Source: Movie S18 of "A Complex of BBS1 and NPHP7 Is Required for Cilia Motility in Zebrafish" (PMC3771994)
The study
The authors inject zebrafish embryos at the 1-cell stage with morpholinos that knock down bbs1, nphp7.2 (a homologue of human NPHP7/GLIS2) or both, and examine kidney development and cilia.

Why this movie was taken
It belongs to a set comparing control, single and combined knockdown embryos, with total morpholino kept constant. This embryo received a low dose of nphp7.2 morpholino (0.1 mM) plus control morpholino (0.2 mM); the methods say p53 morpholino was added to all injections. Live confocal imaging at 55 hours post-fertilization in the Tg(βact:Arl13b-GFP) line, in which GFP labels cilia (shown in grey). One panel: the middle part of the pronephric (kidney) tubule. Embryos were treated with BDM to remove interfering signal from blood flow and mounted in agarose. Acquired at 30 frames per second and replayed in real time; 60 frames, about 2 s. Scale bar 10 µm. Which end of the tubule faces the cloaca is not stated.

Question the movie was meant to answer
How do the cilia in this part of the tubule behave over time at this dose of nphp7.2 morpholino?

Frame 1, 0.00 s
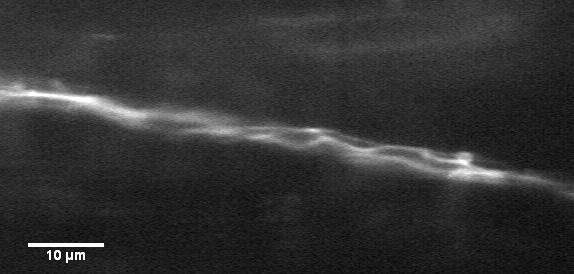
The pronephric tubule is a tube of epithelial cells that carries filtrate from the glomerulus to the cloaca. Its cells project motile cilia into a narrow lumen, and in other zebrafish work the middle segment mixes single-ciliated cells with multiciliated cells whose cilia beat in bundles. Dynein motors slide the axonemal microtubules, bending waves travel along each cilium, and the beating helps drive fluid toward the cloaca. Arl13b-GFP marks the ciliary membrane, so the tubule cells themselves are nearly invisible here. BDM inhibits myosin and stops the heart, so neither pulse nor filtration pressure should be pushing the cilia; axonemal dynein is a different motor.

The test is whether a low dose of nphp7.2 morpholino, which probably leaves some gene function, alters ciliary form or beating. At this moment the tubule still has abundant, long cilia, lying along its axis in an almost unbroken strand only a few micrometres wide. That packing suggests a narrow, undilated lumen, although its walls are unlabelled. Mid-segment, the cilia separate and rejoin in shallow curves, as bundles caught in mid-wave would, but immobile, bent cilia could look the same. Only later frames can separate these, and at 30 frames per second a fast beat may be undersampled.

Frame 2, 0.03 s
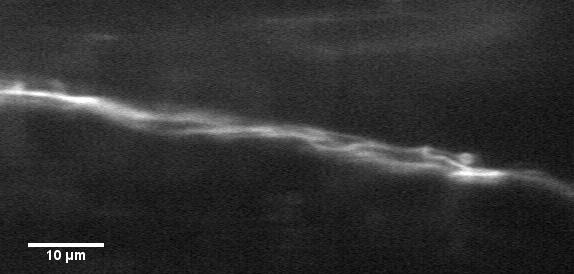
The cilia in the middle of this stretch are beating: within a single 33 ms frame interval the bundle changes shape, which rules out immobile, bent cilia there. The gap between strands closes, and a new trough appears roughly where a crest stood before, about 4 µm from the nearest old troughs on either side. The tubule's overall course stays put, so this is local bending rather than drift of the embryo, and with BDM stopping the heart, dynein-driven microtubule sliding is the likely motor.

The shift is close to half of the roughly 8 µm wave spacing, so the wave could have travelled either way along the tubule. Half a cycle per frame would correspond to about 15 Hz, close to rates of around 20 Hz reported for zebrafish pronephric cilia, but one frame pair cannot establish a frequency.

The beating is not confined to mid-segment. Beside a small round knob near one end, a slender cilium drops by about 0.6 µm where it passes beneath the knob, while the knob itself holds still. The tightly packed cilia at the opposite end keep their outline, so whether they beat is not yet clear.

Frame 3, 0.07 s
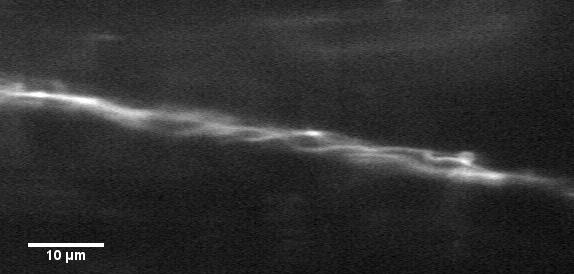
The knob-end cilia swing back, so the active region clearly extends beyond the middle bundle. The slender cilium that sloped from the strand's upper edge into the bright bundle at 0.03 s now lies flatter, meeting the knob before it joins the bundle, close to its 0.00 s pose. Its displacement is under about 1 µm, as expected in a narrow lumen where neighbours and wall leave little room for a wide stroke. The bundle beneath also becomes less compact, so its cilia probably move too.

The roughly 2 µm knob holds its place, so it is probably anchored to the wall, perhaps a cluster of ciliary bases; a membrane swelling or a cilium seen end-on remains possible.

Mid-segment, the strands part again and a compact bright spot appears, probably where cilia cross or bend along the optical axis. The bright segment at the opposite end keeps its outline, but tightly packed cilia beating there could be hard to resolve.

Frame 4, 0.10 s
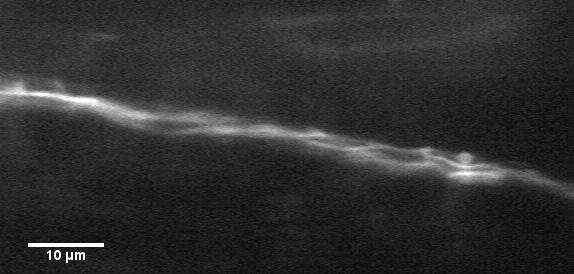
The cilia at the knob end keep beating, and the slender cilium now bends away from the knob. It touched the knob one frame ago and now passes about 0.7 µm below it, while a gap opens between neighbouring strands toward mid-tubule. The brightest part of the bundle beneath shifts about 4 µm the same way, more likely from cilia bending into focus or overlapping than from material moving along them.

The knob stays put as a smooth, 2 µm ball, so it is not part of that cilium's moving shaft. Its roundness fits a membrane swelling or a cilium seen end-on better than my suggested cluster of bases. A second fixed point, where the cilium kinks about 5 µm away, may be an attachment or crossing.

Mid-segment, the gap that opened at 0.07 s closes again. Open, closed, open, closed over four frames is consistent with a beat near 15 Hz, though this run is too short to measure it.

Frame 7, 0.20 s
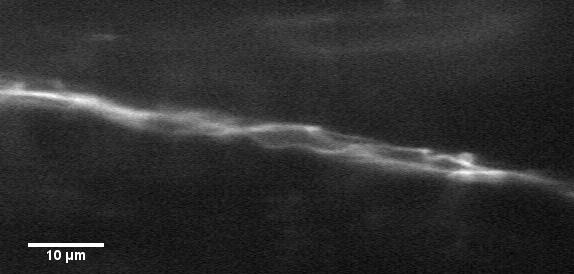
The mid-segment cilia keep beating through these three frame intervals and swing apart enough to open a lens-shaped gap about 2.7 µm across. The lumen here must therefore be at least about 3 µm wide, which gives no sign of marked dilation. The gap stays open at 0.17 and 0.20 s, so my strict open-closed alternation fails. The lower bundle's bends at 0.13 s, however, nearly recur at 0.20 s, with a different shape between, a two-frame repeat that suits a beat near 15 Hz. Sampling at 30 frames per second can alias a faster beat and still hides the wave's direction.

The slender cilium moves less than before and shows no such repeat. Close to the knob its height changes by only about 0.3 µm from 0.13 to 0.20 s, while the stretch between kink and knob rises steadily by about 0.5 µm, from nearly flat to a gentle arch. Stroke size may therefore vary from beat to beat, or part of this stroke may lie out of the plane.

The compact bright spot stays within about 1 µm while the shafts around it move, so it is probably an anchored base or attachment rather than the transient crossing I suggested. At this low dose, dynein-driven bending clearly persists.

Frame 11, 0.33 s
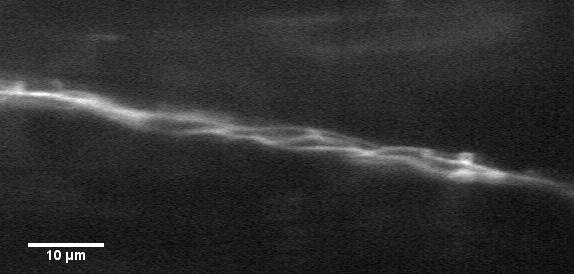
The mid-segment cilia beat without pause, and this stretch changes my rate estimate. A bright trough between the compact spot and the knob, seen at 0.17 s, returns two frames later at 0.23 s and then three frames later at 0.33 s. Mixed two- and three-frame returns put the rate between 10 and 15 Hz, near 12 Hz, or near 18 Hz aliased by the frame rate, rather than exactly 15 Hz. The two readings imply opposite wave directions, so direction stays open. The faster one lies closer to published pronephric rates, but two returns cannot settle it.

The compact spot holds within about 1 µm while strands swing around it, and by 0.33 s they fan out from it. It is probably an attachment shared by several cilia, as on a multiciliated cell, though a crossing in projection could look similar. The knob-end cilia also keep moving, still with small strokes and without so clear a rhythm.

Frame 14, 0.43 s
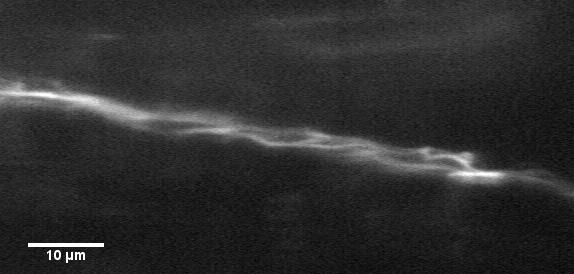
The knob-end cilia now beat with a clear alternation, so my remark that they lacked a clear rhythm no longer holds. At 0.33 and 0.40 s the slender cilium runs past the underside of the knob, separate from the bundle beneath. At 0.37 and 0.43 s it dives into that bundle, which draws into a straight, compact band. Both switch together, suggesting coordinated bending, perhaps by fluid coupling or contact in the narrow lumen.

The bright convergence between spot and knob also returns after two frames, at 0.40 s, and is not restored at 0.43 s. Its returns since 0.17 s are therefore two, three and two frames: three cycles in seven frames, or about 13 Hz, with about 17 Hz the aliased alternative. A steady beat at either rate would mix intervals in this way. Near half a cycle per frame, wave direction remains undetermined.

The kink about 5 µm from the knob stays put while the shaft between them changes curvature, making an attachment, possibly this cilium's base, more likely than a crossing.

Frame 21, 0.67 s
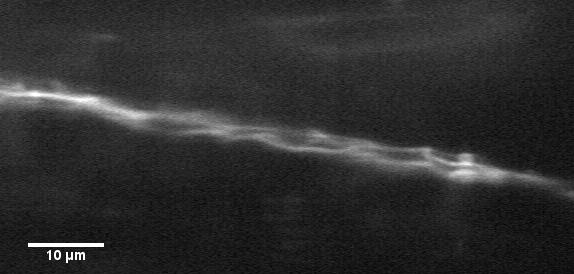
The knob-end cilia repeat their beat closely enough to refine my rate estimate. The slender cilium sags beneath the knob at 0.50 s and again at 0.67 s, as it did at 0.33 s. The arched shape that precedes the sag at 0.47 s also returns at 0.63 s, and the bundle beneath loosens and tightens with it. This five-frame repeat fits two cycles (about 12 Hz) or three (about 18 Hz), which would reconcile my earlier two- and three-frame repeats without a change in rate. The faster value is closer to published pronephric rates, but the frame rate cannot separate them, so wave direction is still unresolved.

The knob and kink hold still, and at 0.50 and 0.67 s a nearly straight strand from mid-tubule also reaches the kink. It may therefore be a shared attachment or contact rather than one cilium's base. Mid-segment cilia also keep bending, with no visible sign that beating is failing at this dose.

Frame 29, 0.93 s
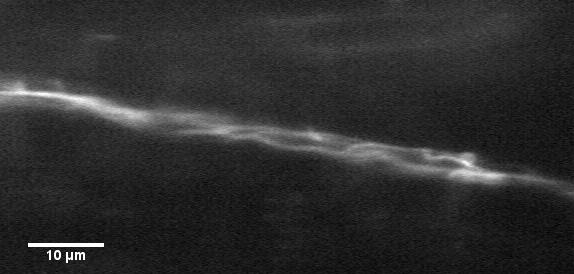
The knob-end cilia keep beating, but their rhythm is less fixed than my five-frame repeat implied. The arch and sag recur on schedule at 0.80 and 0.83 s, yet the sag at 0.77 s is followed five frames later, at 0.93 s, by an arch. The beat need not be irregular: a steady rate slightly off 12 Hz, or off 18 Hz if aliased, would drift against a five-frame schedule and slip occasionally. A modestly varying rate would do the same.

Mid-segment, a larger bend forms at 0.83 s, with two troughs about 10 µm apart and a crest rising over the compact spot. By 0.93 s the nearest crest lies about 4 µm closer to the knob. That could be a wave travelling that way, but at this sampling a different crest may have taken its place, so direction stays open.

The spot merges into the arch at 0.83 s and sharpens again at 0.93 s in the same place, still compatible with an attachment. The cilia retain flexible, vigorous bending at this dose.

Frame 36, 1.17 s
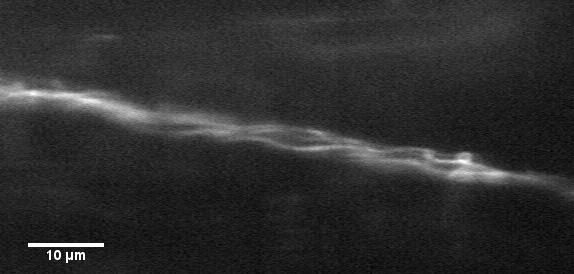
The mid-segment cilia are still beating strongly, and for a few frames one bend can be followed. The lower bundle's trough moves away from the knob in each frame from 0.93 to 1.04 s, by unequal steps of about 1 to 4 µm that average a little under 3 µm, somewhat over a third of the wave spacing. This suits either 10–12 Hz with waves travelling away from the knob or about 18–20 Hz travelling toward it, so direction and rate remain tied together.

By 1.17 s the strands again bow apart by about 2.5 µm beneath the compact spot. That is close to the earlier maximum and gives no hint that the lumen is widening. The spot holds within about 1 µm, strengthening the case for an attachment.

The slender cilium's full swing, arch to sag to arch from 0.93 to 1.00 s, covers about 1 µm. From 1.04 to 1.17 s its stroke shrinks to roughly half, and it lies nearly flat under the knob at 1.10 s and again at 1.17 s. This is a weaker passage rather than a stop, since it still changes shape every frame; a stroke partly out of the plane could look similar. At the far end, brightness shifts within the packed strand, so those cilia are probably moving too.

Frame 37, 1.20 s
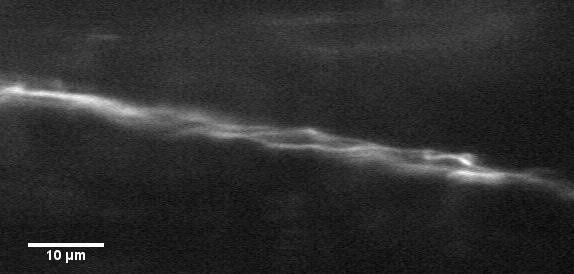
The knob-end cilia return to a full stroke: the slender cilium, nearly flat at 1.17 s, becomes an arch at 1.20 s, rising about 0.7 µm between kink and knob before dipping steeply past the knob. This is its first full arch since 1.00 s, so stroke size varies over a few beats without the beat stopping. The bundle beneath draws into a tighter band in the same step, so the coordination between them persists.

The strand reaching the kink from mid-tubule flattens as the cilium beyond it rises, while the kink stays put. Opposite bending about a fixed point suits a pivot or shared attachment, though two separate cilia meeting there could look the same.

Mid-segment, the widest gap narrows and the lower trough again lies farther from the knob, by about 2–3 µm. That resembles the earlier run of steps, but one step cannot give wave direction.

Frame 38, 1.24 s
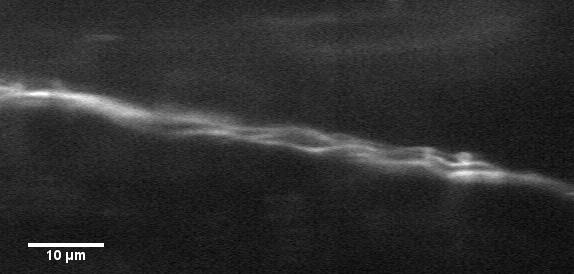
The knob-end cilia swing through the opposite half of their beat. The slender cilium's arch at 1.20 s becomes a sag about 1 µm lower, resting against the underside of the knob and running on beyond it. On the other side of the kink the strand bows upward, opening a gap nearly 2 µm wide. Opposite bending about the kink has now reversed sign, strengthening the idea of a pivot or shared attachment, though two cilia meeting there remain possible.

The bundle beneath also rises toward the kink and then falls steeply, roughly parallel to the slender cilium, so their bending stays coordinated. It remains a compact band under the knob despite the sag, so the loosening I linked to sagging is not consistent.

Mid-segment, a trough lies about 5 µm nearer the knob. With roughly 8 µm spacing, a following trough stepping 3 µm the other way would look the same, leaving direction open. Beating shows no visible weakening.

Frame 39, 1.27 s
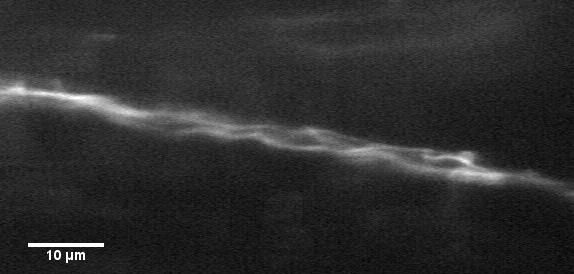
The knob-end cilia swing back within one frame: the slender cilium rises about 1 µm from its sag into an arch, then dives past the underside of the knob into the bundle, leaving a lens-shaped gap beneath it. The bundle also changes phase, forming a crest on the mid-tubule side of the kink where it had sagged. Arch, sag, arch from 1.20 to 1.27 s is a clean two-frame return, and the switch in both places again suggests coordinated, dynein-driven bending near half a cycle per frame, with direction unresolved.

The kink now looks like two things: the mid-tubule strand runs nearly straight above, while the slender cilium's near end lies about 0.8 µm below it. That weakens my single-pivot idea and favours two cilia that meet or overlap. The bundle under the knob broadens during this arch, so arching does not reliably tighten it either.

Mid-segment, the compact spot sharpens again in place, still compatible with an attachment.

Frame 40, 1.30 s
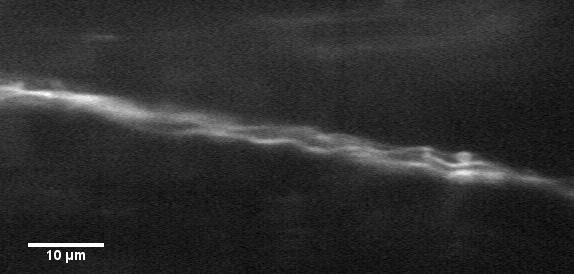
The knob-end cilia complete another half-beat: the slender cilium drops about 1 µm between kink and knob into a sag, while its continuation beyond the knob rises by a similar amount. Opposite displacement on the two sides shows a bending wave in the shaft rather than the whole cilium being pushed sideways, as expected of dynein-driven sliding. The sag closely repeats 1.24 s, so arch and sag have alternated since 1.20 s, consistent with about 15 Hz or slight variation around it, though not proof of the true rate.

The bundle beneath again rises near the kink and falls steeply alongside the slender cilium, so their coordination also repeats. The knob stays put as a round ball while the shaft passes beneath it, so it is not simply a bend of that shaft.

Two endpoints about 0.9 µm apart remain at the kink, further favouring two cilia meeting there, although a sharp hook in one could look similar. Mid-segment, the strands draw closer and the troughs shift again, without revealing wave direction.

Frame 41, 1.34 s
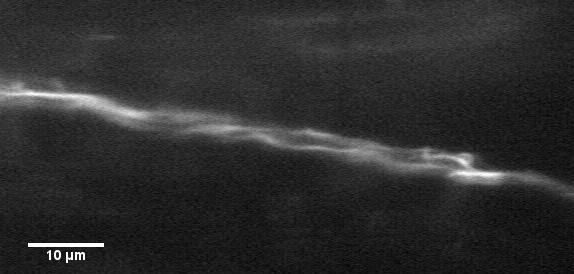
The knob-end cilia beat back again. The slender cilium rises about 0.9 µm between kink and knob, then plunges steeply into the bundle, while the length beyond the knob drops by about 1 µm and is lost against its neighbours. This reverses the opposite-sided displacement seen one frame ago, as expected of a dynein-driven bending wave, and alternation now holds from 1.20 to 1.34 s. The bundle draws into a straight, compact band about 6 µm long during this arch, unlike at 1.27 s, so its compaction varies from beat to beat.

The knob stays in place but now shows a curved rim beside the crossing shaft. A swelling outlined by Arl13b-rich membrane fits, though a looped cilium could look similar. At the kink, a short bridge joins the two endpoints, which weakens my two-cilia reading and revives a hook or shared attachment.

At the far end, the packed cilia form a distinct downward bend, firmer evidence that they also move.

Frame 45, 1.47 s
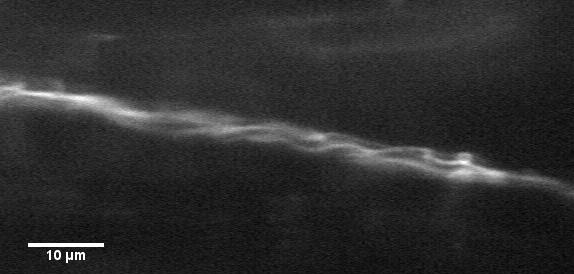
The cilia keep beating along this stretch, but the knob-end alternation slips again. The slender cilium's arch at 1.34 s gives way to a nearly flat pose at 1.37 s and a full sag only at 1.40 s, then an arch at 1.44 s and another sag at 1.47 s. This three-frame return between arches, after several two-frame ones, again fits a beat near 12 or 18 Hz sampled at 30 frames per second, so the steady run from 1.20 s probably didn't mean exactly 15 Hz. At 1.47 s the mid-tubule strand also bows up beside the kink, repeating the opposite-sided bending of 1.24 s.

Mid-segment, the lower bundle bends more tightly at 1.37 s, with troughs about 6 µm apart, so bend spacing varies. The strands close at 1.40 s and part by about 2 µm at 1.44 s. The compact spot fades into them, then returns brightly and shifts nearly 1 µm by 1.47 s. That weakens my attachment reading: overlapping or obliquely bent cilia may supply much of its brightness, though an anchor moving in and out of focus remains possible.

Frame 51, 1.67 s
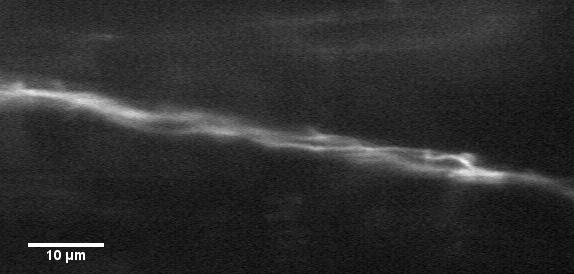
The cilia keep beating, and the knob-end rhythm again mixes intervals. The slender cilium sags at 1.54 s, dives into the bundle at 1.57 s, is nearly flat under the knob at 1.60 s, sags again at 1.64 s, and by 1.67 s arches and plunges as steeply as at 1.34 s. Another three-frame return after a shorter one still fits a beat near 12 or 18 Hz, with no sign of a stall.

Mid-segment, the cilia open a lens-shaped gap beneath the compact spot at 1.57 s, then shift into a different bend pattern at each frame. By 1.67 s a lower strand runs almost straight for about 10 µm. Since the knob-end arch is large at the same moment, this is probably a passing phase of the beat rather than weakening.

As the strands drop, a short prong remains at the compact spot, which wanders just over 1 µm. This partly restores my attachment reading, perhaps a ciliary base at the wall, though a cilium bent out of the plane could look similar.

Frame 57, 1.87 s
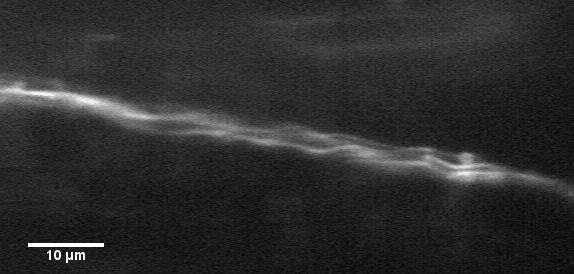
The mid-segment cilia recover strong bending, supporting my view that the straight lower strand at 1.67 s was a passing phase of the beat. It bends again by 1.70 s and parts from the upper cilia around 1.77 s. By 1.84 s it carries two troughs about 7 µm apart. From 1.80 to 1.87 s the troughs shift by roughly 2–3 µm per frame away from the knob, or 4–5 µm toward it. These correspond broadly to 9–13 or 17–21 Hz, which includes the pair suggested at the knob end but is too loose to confirm it, and direction remains unresolved.

There the slender cilium sags at 1.70, 1.80 and 1.87 s and arches or dives between, again mixing three- and two-frame returns. The compact spot holds within about 1 µm until 1.80 s, then blends into a bowed upper strand, so attachment and overlap both remain possible.

At this dose, dynein-driven beating persists without visible dilation, but fluid output is not measured here.

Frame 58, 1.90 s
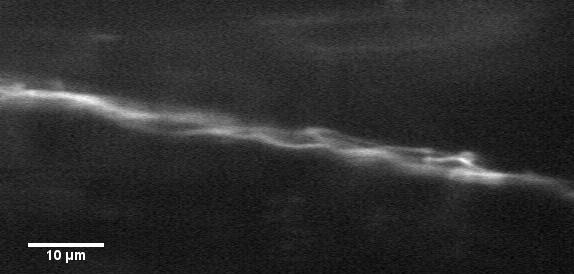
The knob-end cilia make another half-beat. The slender cilium rises about 1 µm between kink and knob, from a sag into an arch against the knob's underside, and then plunges into the bundle. Its length beyond the knob, which stood clear of the bundle at 1.87 s, drops by about 1 µm and merges with it, the opposite-sided displacement expected of a dynein-driven bend passing along the shaft. The bundle changes with it, its brightest part now lying beyond the knob, probably because a different stretch overlaps or comes into focus.

At the kink, the mid-tubule strand and the slender cilium end separately, about 1.2 µm apart. The upper end barely moves while the slender cilium changes curvature, so I again favour two cilia over one shared attachment; the lower end may be the slender cilium's base.

Mid-segment, the strands part beneath a bright point on the upper strand, and the lower trough lies nearly 4 µm farther from the knob. That is again close to half a wave spacing, leaving wave direction unresolved.

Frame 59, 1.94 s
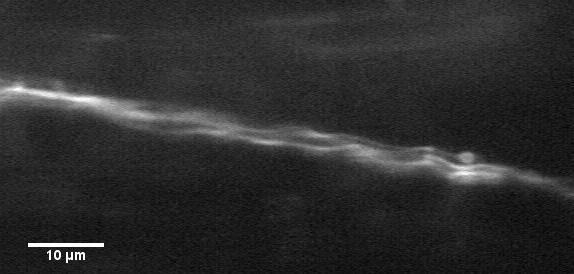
The knob-end cilia complete the return half of their beat. The slender cilium drops about 1 µm between kink and knob, from an arch into a sag, while its length beyond the knob lifts out of the bundle by a similar amount. This opposite-sided displacement, with sag, arch and sag from 1.87 to 1.94 s, is again what dynein-driven bending near half a cycle per frame would give, with direction unresolved.

The bundle rises by up to 1 µm beneath the kink and falls alongside the slender cilium, repeating their coordinated pose at 1.24 and 1.30 s. The knob stands clear of the shaft as a round 2 µm ball, more likely a separate membrane swelling or end-on cilium than part of this one.

At the kink the upper end stays put while the lower shifts nearly 0.5 µm, which fits two cilia but weakens my suggestion that the lower end is an anchored base. Mid-segment, the lower strand flattens, probably another passing phase.

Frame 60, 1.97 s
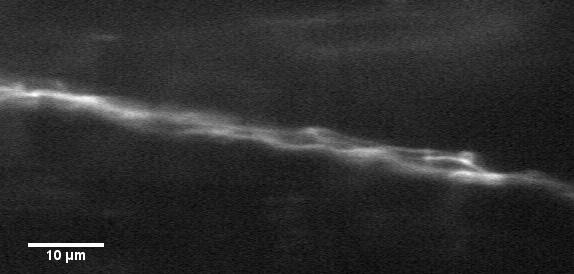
The knob-end cilia swing back once more as the recording ends. The slender cilium rises about 0.8 µm between kink and knob into an arch against the knob's underside, then plunges into the bundle. The bundle beneath the kink drops by a similar amount, opening a gap of about 1.6 µm between them. Arch, sag, arch from 1.90 to 1.97 s adds another clean two-frame return, without deciding between the possible rates.

The slender cilium's near end stays within about 0.3 µm as its shaft bends, partly restoring the idea of an anchored base. The upper strand passes about 1 µm above it, favouring two cilia, although faint signal links them.

Mid-segment, the strands part again by about 2 µm beneath the compact spot. At this low dose, long cilia keep bending vigorously in a narrow lumen for the full 2 s. In the same study, embryos given twice this dose and showing cysts have cilia with greatly reduced motility (Movie S7). Residual nphp7.2 function is therefore the likelier reason for beating here, assuming the morpholino acts specifically; subtler defects in beat pattern, direction or flow remain untested.

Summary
The pronephric tubule moves filtrate toward the cloaca, partly by beating cilia in its narrow lumen. Arl13b-GFP shows the ciliary membranes, not the tubule walls. In this low-dose nphp7.2 embryo, long cilia form an almost continuous strand along the tubule and bend throughout the 2 s. With BDM stopping the heart and the strand's overall course fixed, axonemal dynein is the likely motor.

Mid-segment, bends shift within one frame (0.00–0.03 s), and cilia repeatedly part by 2 to nearly 3 µm and close again (open at 0.20, 1.17 and 1.97 s). Near the knob, a slender cilium alternates between arch and sag from the first frames, with small strokes until about 0.47 s and a weaker passage at 1.04–1.17 s, but swings of about 1 µm at 1.20–1.34 and 1.87–1.97 s. Over the whole movie its beat gives a clear line at 12.4 Hz. At 30 frames per second this could be a true 12.4 Hz, an aliased 17.6 Hz, or, if exposures were short, even about 42 Hz, a rate reported for Kupffer's vesicle cilia [PMC5383854]. Wave direction therefore stays unresolved. A straighter lower strand at 1.67 s was bending again by 1.70 s. Packed cilia toward the far end also beat, one stretch switching nearly every frame (apparent rate near 15 Hz).

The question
The movie answers largely yes for motility: at this dose the resolvable mid-tubule cilia keep beating, with no visible stall. The steps from 0.00 to 0.10 s establish motion, 1.20–1.34 s shows repeated half-beats, and 1.90–1.97 s shows beating persisting to the end. Compared with the matching control-morpholino movie (Movie S13, mid-tubule), the cilia here change as much from frame to frame relative to their brightness (about 16% in each), and a similar share of the motion is fast (about 60% of it above 8 Hz). The same measure falls to about 5–6% in the mid-tubule of a high-dose bbs1 embryo (Movie S5), where slow motion near 2.5 Hz dominates, and in the anterior tubule of a 0.2 mM nphp7.2 embryo (Movie S7). Residual nphp7.2 function therefore probably suffices at 0.1 mM, assuming the morpholino acts specifically. The narrow course gives no sign of marked dilation, though unlabelled walls make that indirect. Cilium length is a weak readout, because extra Arl13b itself lengthens zebrafish cilia in Kupffer's vesicle [PMC5383854]. True frequency, waveform and flow are not measured, and one field per embryo, in different tubule segments for some comparisons, cannot show how consistent this is.

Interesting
1. A round, roughly 2 µm Arl13b-GFP knob stays put, within about 0.1 µm, while a cilium bends beneath it. It could be a membrane swelling, a looped or end-on cilium, or clustered bases. Its persistence is clear; its identity is not. A compact bright body also sits at a cilium's end in the control tubule of Movie S13, so bright bodies need not reflect knockdown, though the two may differ. Z-stacks with acetylated-tubulin and basal-body labels, or electron microscopy, would test this.

2. The slender cilium and the neighbouring bundle bend in a fixed relation just beside the kink: the bundle rises when the cilium sags and falls when it arches (correlation about 0.7), but bundle height does not follow it directly beneath the knob. Fluid coupling, contact or shared cellular origin could link them; I am confident of the local association, not its cause. High-speed imaging with cell-membrane labelling, and raised fluid viscosity, could help separate these.

3. Arch-sag returns mix two and three frames. A steady beat at 12.4 or 17.6 Hz explains most of this without any irregularity, but stroke size varies and different stretches show different apparent rates (12.4 Hz near the knob, about 15 Hz toward the far end). The control's motion is also spread over several apparent rates (mainly 8–13 Hz), so this spread is not evidence of an nphp7.2 defect. Imaging at 200 frames per second or more in controls and across doses would settle rate, regularity and wave direction.

